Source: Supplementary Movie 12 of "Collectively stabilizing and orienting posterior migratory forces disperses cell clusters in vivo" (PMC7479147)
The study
The authors film primordial germ cells (PGCs) in living Drosophila embryos. These cells are carried into the embryo as a cluster enclosed by the endoderm. The study examines how PGCs behave there, and what the guidance receptor Tre1, actomyosin contractility and cell adhesion contribute.

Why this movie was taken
It is the control for an experiment in which the myosin II regulatory light chain is depleted in PGCs by degrading its GFP-tagged form; the depleted embryo is in a separate movie. The exact control genotype is not stated. Magenta is lifeact-tdTomato, an F-actin marker expressed in PGCs under the nanos promoter; green is myosin II regulatory light chain-GFP, which is not restricted to PGCs. One panel, a single two-photon Z plane. The movie begins at the onset of the endoderm's epithelial-to-mesenchymal transition. The printed clock runs from 0 to 30 min over 16 frames (about 2 min apart). No scale bar is visible in the frames checked.

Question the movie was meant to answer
How do the PGCs and their positions relative to the endoderm change, if at all, over these 30 min in a control embryo?

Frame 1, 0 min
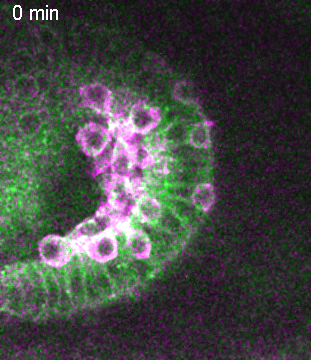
The PGCs, future sperm or egg precursors, sit here as a cluster in the pocket of the posterior midgut endoderm, the epithelium that carried them into the embryo. In earlier work, PGCs in this pocket lose their mutual adhesion, polarise under the G-protein-coupled receptor Tre1, and crawl between endoderm cells as that epithelium loosens through its epithelial-to-mesenchymal transition. Myosin II contracts cortical actin and could help PGCs round up, separate or move. This control shows the normal course against which PGCs lacking the regulatory light chain can be judged.

At the onset of the transition, most PGCs are still massed along the inner face of the endoderm. Lifeact outlines their cortices, and in the packed core these outlines merge with strong myosin signal, though the endoderm's apical myosin may contribute there. Several PGCs at the cluster's edge are already round and distinct, with an actin-rich cortex around a dark interior. The surrounding endoderm still looks epithelial, with myosin tracing elongated cell borders that radiate outward. A few lifeact-positive round cells lie at its outer margin; they may have crossed early or never been enclosed, which one plane and one time point cannot settle.

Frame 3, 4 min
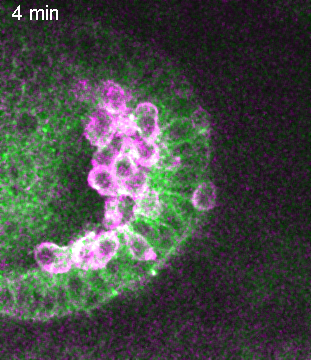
One PGC at the edge of the cluster has polarised and is pushing into the endoderm. It was round at first, became pear-shaped by 2 min, and is now drawn out, with a lifeact-rich, myosin-poor tip pointing toward the epithelium's outer face. That asymmetry fits an actin-driven front, with myosin perhaps tensing the cortex elsewhere, though one plane cannot exclude a bleb that has regained its actin. The cell body has moved little, so this is the start of invasion rather than a crossing.

In the core, merged outlines have resolved into individual rounded PGCs, and one bulges into the lumen. Its neighbours still touch it, so adhesion is probably loosening but not lost; a shift in focal plane could add to this impression, since two outer-margin cells have also faded. The endoderm beside the invading PGC keeps its elongated borders, whereas those on the flank are less regular, a possible early sign of the transition. The other outer-margin PGC stays put.

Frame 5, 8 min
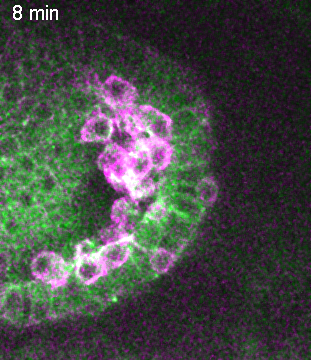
The invading PGC has now carried its body through the endoderm. Its lifeact-rich tip reached further outward by 6 min, and by 8 min a rounded cell sits at the epithelium's outer face, with a thin actin- and myosin-positive line leading back toward the cluster. Front extension followed by body translocation favours migration over a transient bleb; the line may be a trailing tail or the endoderm borders it squeezed between.

Elsewhere PGCs are polarising away from one another. One at the luminal edge has become angular, with a lifeact-rich point facing the lumen and more myosin on its cluster-facing side, while another has widened against the endoderm. Gaps now separate some neighbours, yet the core has merged again around strong actin and myosin, so its earlier resolution was not lasting separation. Myosin-rich rears may be converging there, though overlapping cortices or endoderm apical myosin could contribute. The other outer-margin PGC has barely moved.

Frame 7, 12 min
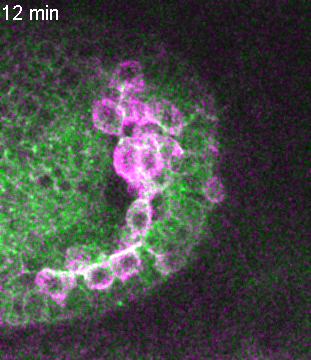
Several PGCs along the flank now share one polarity, with their bodies toward the endoderm and their luminal sides edged by actin and myosin. By 10 min these edges joined into a nearly continuous band across three neighbours, and by 12 min it is straighter. The PGC at the band's far end, round at 8 min, has shifted into the endoderm and extended a lifeact-rich, myosin-poor protrusion outward. This fits actin-driven fronts with contractile rears, though the band's smoothness suggests that endoderm apical myosin may contribute. The open lumen they face has narrowed to about half its 4 min area in this plane, through tissue movement or a focal shift.

Separation is uneven. The PGC between flank and core is now oval, myosin lining its whole cortex, and keeps narrow contacts at both ends, while the core remains packed. A PGC on the core's endoderm side has a lifeact-rich point facing outward, perhaps an early front. The angular luminal PGC has rounded up, so its lumen-directed point was transient rather than lasting polarity. The PGC that crossed stays at the outer face; its outline is less distinct, but its lifeact signal has not clearly fallen.

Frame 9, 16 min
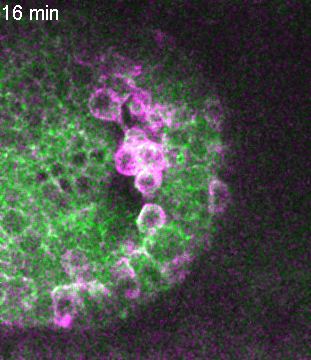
The flank PGCs are now going their separate ways, advancing into the endoderm as individuals. By 14 min their shared luminal band had split, leaving one PGC with its own curved actin- and myosin-rich cap. Lifeact in the band is about as strong as in PGC cortices and far above the faint signal at endoderm borders, so PGC rears contribute to it, though endoderm apical myosin may add to the straight remnant. By 16 min the capped cell has shifted outward and lengthened, with a small lifeact-rich spot at its outward end. The far-end PGC is stretched between the band remnant and a lifeact-rich, myosin-poor front near the endoderm's outer face, consistent with protrusion ahead and contraction behind. Its middle neighbour has faded, so its route is unknown. The endoderm's regular elongated borders are now hard to recognise around the pocket, as expected from its transition.

The oval PGC rounded up by 14 min and by 16 min is visibly separated from the core, with myosin around its cortex; cortical tension may help break weakening contacts. Another round PGC stands out at the core's edge, and the gap beside the luminal PGC has opened further. The core is shrinking, but still packed. The outer-margin PGC that had stayed put is now elongated along the endoderm's outer face.

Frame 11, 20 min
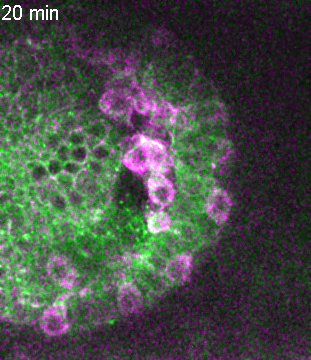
The flank PGCs are completing their crossing by bringing their bodies after their fronts. The far-end PGC's body shifted outward by 18 min, and by 20 min it sits rounded at the endoderm's outer face, trailing a narrow tail that carries actin and myosin. The capped PGC's outward lifeact-rich point was strongest at 18 min, at the outer face, and its body has now followed. Myosin contraction probably helps squeeze each body through and draw in its tail. Their luminal actomyosin band broke up as the cells left, which fits PGC-owned rears; however, in other work the endoderm's apical junctions dissolve during this transition (PMC9281564), so loss of an endoderm belt could also contribute. Dispersal is not uniform: one PGC on the luminal side of the former band has stayed deep while its neighbours moved out. The first PGC to cross is distinct again at the outer face, so it has remained there.

Near the core, separation may be reversible. The isolated PGC and its neighbour, clearly apart at 18 min, are linked by a thin lifeact-positive contact at 20 min. The neighbour has lengthened, with more myosin toward the core, while the isolated cell is now a compact, myosin-rich profile: either it is contracting or the plane is grazing its cortex, in which case the contact may be overlap. The core remains packed. The elongated PGC at the outer face has shortened and broadened, so PGCs keep remodelling their cortex after reaching this side.

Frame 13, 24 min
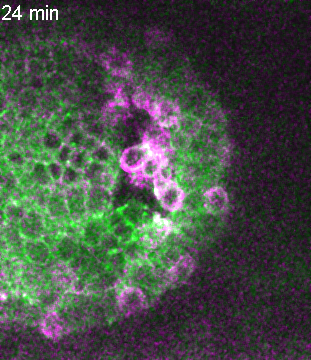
The PGC that had separated from the core is changing its relation to the endoderm, though whether it is entering cannot be settled here. At 22 min it was a round cell with a dark interior and a clear gap from its neighbour, so the thin contact at 20 min was lost or had been overlap, and its compact profile then was probably a grazing section rather than contraction. By 24 min its body is faint and lies about half a cell diameter farther from the core, leaving a compact actin- and myosin-rich cap at the lumen. That could be a contractile rear behind a cell starting to enter, or a cell that has mostly left the plane.

The neighbour's body has shifted outward while a narrow actomyosin-rich neck still joins it to the core. Smaller outlines now resolve beside the large luminal PGC, so the core may be loosening, with actin and myosin strongest where cells meet. Sharp myosin borders with little lifeact have appeared along the lumen, showing that endoderm myosin is separable from PGC rears, though it may have entered the plane.

At the outer face, one PGC has rounded up; the tailed one still trailed its tail at 22 min and is fading at 24 min, so tail retraction cannot be confirmed.

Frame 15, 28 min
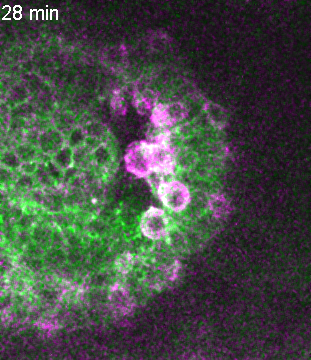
The PGCs that left the core are rounding up individually, while those still in it stay bound together. The neighbour lost its thick neck by 26 min, when it was broad with a blunt outward point and a myosin-rich luminal side. By 28 min it is round within the endoderm's inner part, with only thin actin- and myosin-positive strands reaching back toward the core. These may be stretched adhesions or retraction fibres, or endoderm borders.

The PGC that separated earlier has not advanced outward. Its body became visible at 26 min below its luminal actomyosin cap, and it is now a bright ring at the luminal edge with the cap reduced to a small point: the cell either paused and rounded or has come back into the plane.

The smaller core outlines have merged again, so that loosening did not last or the plane no longer cuts between them. PGCs on the other flank now resolve more separately. A faint lifeact-positive outline is again in view at the outer face there, close to where one lay between 14 and 18 min, so it need not be a new arrival. The endoderm's luminal myosin borders look more broken, perhaps reflecting remodelling or a focal shift.

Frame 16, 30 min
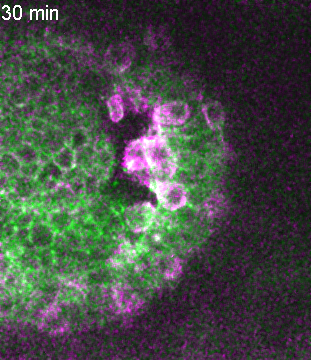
By 30 min the control PGCs have partly dispersed: several lie at the endoderm's outer face or within it, while a smaller group remains joined at the lumen. The rounded neighbour again has a broad actin- and myosin-rich wedge facing the core, so its 28 min rounding was not a clean release. Strong lifeact in that wedge supports a PGC-owned rear or tether over endoderm borders alone, and contraction there may be pulling against remaining adhesion.

The core now resolves into at least two PGCs with a sharp, shared actomyosin-rich border, so they are distinct cells still in contact. On the other flank, one PGC is a clear oval with lifeact concentrated toward the lumen, and a slender one lies at the lumen's edge. The PGC that separated from the core early has shifted toward the lumen and dimmed, so it has not visibly crossed; a focal shift probably contributes. The outer-face outline on that other flank is clearer, confirming a PGC there, though its route remains unseen.

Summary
PGCs leave the midgut pocket by loosening their mutual contacts, polarising and moving individually into the endoderm as it loses epithelial order. At 0 min most were massed along its luminal face. One PGC extended a lifeact-rich, myosin-poor front by 4 min, and a rounded cell sat at the outer face by 8 min and stayed there. Flank PGCs then shared a luminal actomyosin band that split by 14 min. The far-end cell was stretched behind an outward front at 16 min and rounded at the outer face, with a tail, by 20 min. This sequence fits actin-driven protrusion followed by myosin-assisted movement of the body and tail, though no force was measured and full tail retraction was not seen.

Around the core, PGCs rounded up, separated and sometimes appeared to re-form contacts. At 30 min several still adhered there, one pulled out into an actomyosin-rich wedge. Meanwhile the endoderm's regular elongated borders at 0 min became hard to recognise, on the flank by about 8 min and around the rest of the pocket by 16 min, consistent with its transition, although focal change may exaggerate this.

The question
In this control, PGCs go from a largely continuous luminal mass to a partly dispersed population: some reach the endoderm's outer face, others lie within it, and a smaller core remains at the lumen. Frames at 0, 8, 16, 24 and 30 min show this progression, with the 16 and 20 min frames showing one crossing best. The movie answers the question partly. Dispersal is clear, but one plane cannot give the fraction that crossed, distinguish every departure from focal drift, or exclude that some outer PGCs were already outside at 0 min. Alone, it cannot show that myosin is required; in the companion depletion embryo most PGCs stay clustered, yet one still reaches the outer margin with a tail by 30 min.

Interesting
First, PGC myosin is often strongest on the side facing the core or lumen (8, 12 and 30 min), and it stays on the inner side of the far-end cell at the outer face (20 and 22 min), away from the endoderm's luminal surface. Contractile rears may converge and pull cells apart against adhesion. I am moderately confident in the pattern, less in the force; PGC-specific myosin labelling and laser cutting of rears or tethers would test it.

Second, separation may be reversible: one PGC was apart at 18 min, linked to its neighbour at 20 min and apart again at 22 min. Adhesion may weaken gradually rather than switch off. Confidence is low, because the linked frame also cut the cell at a different level; fast volumetric imaging with labelled E-cadherin would distinguish re-adhesion from overlap.

Third, round PGCs already lay at the outer margin at 0 min, and one elongated by 16 min and rounded by 24 min. Some may cross early or never be enclosed, then remodel without travelling far. Their presence is clear, their origin unknown; photoconverting single PGCs before the transition and tracking them in three dimensions would settle it.

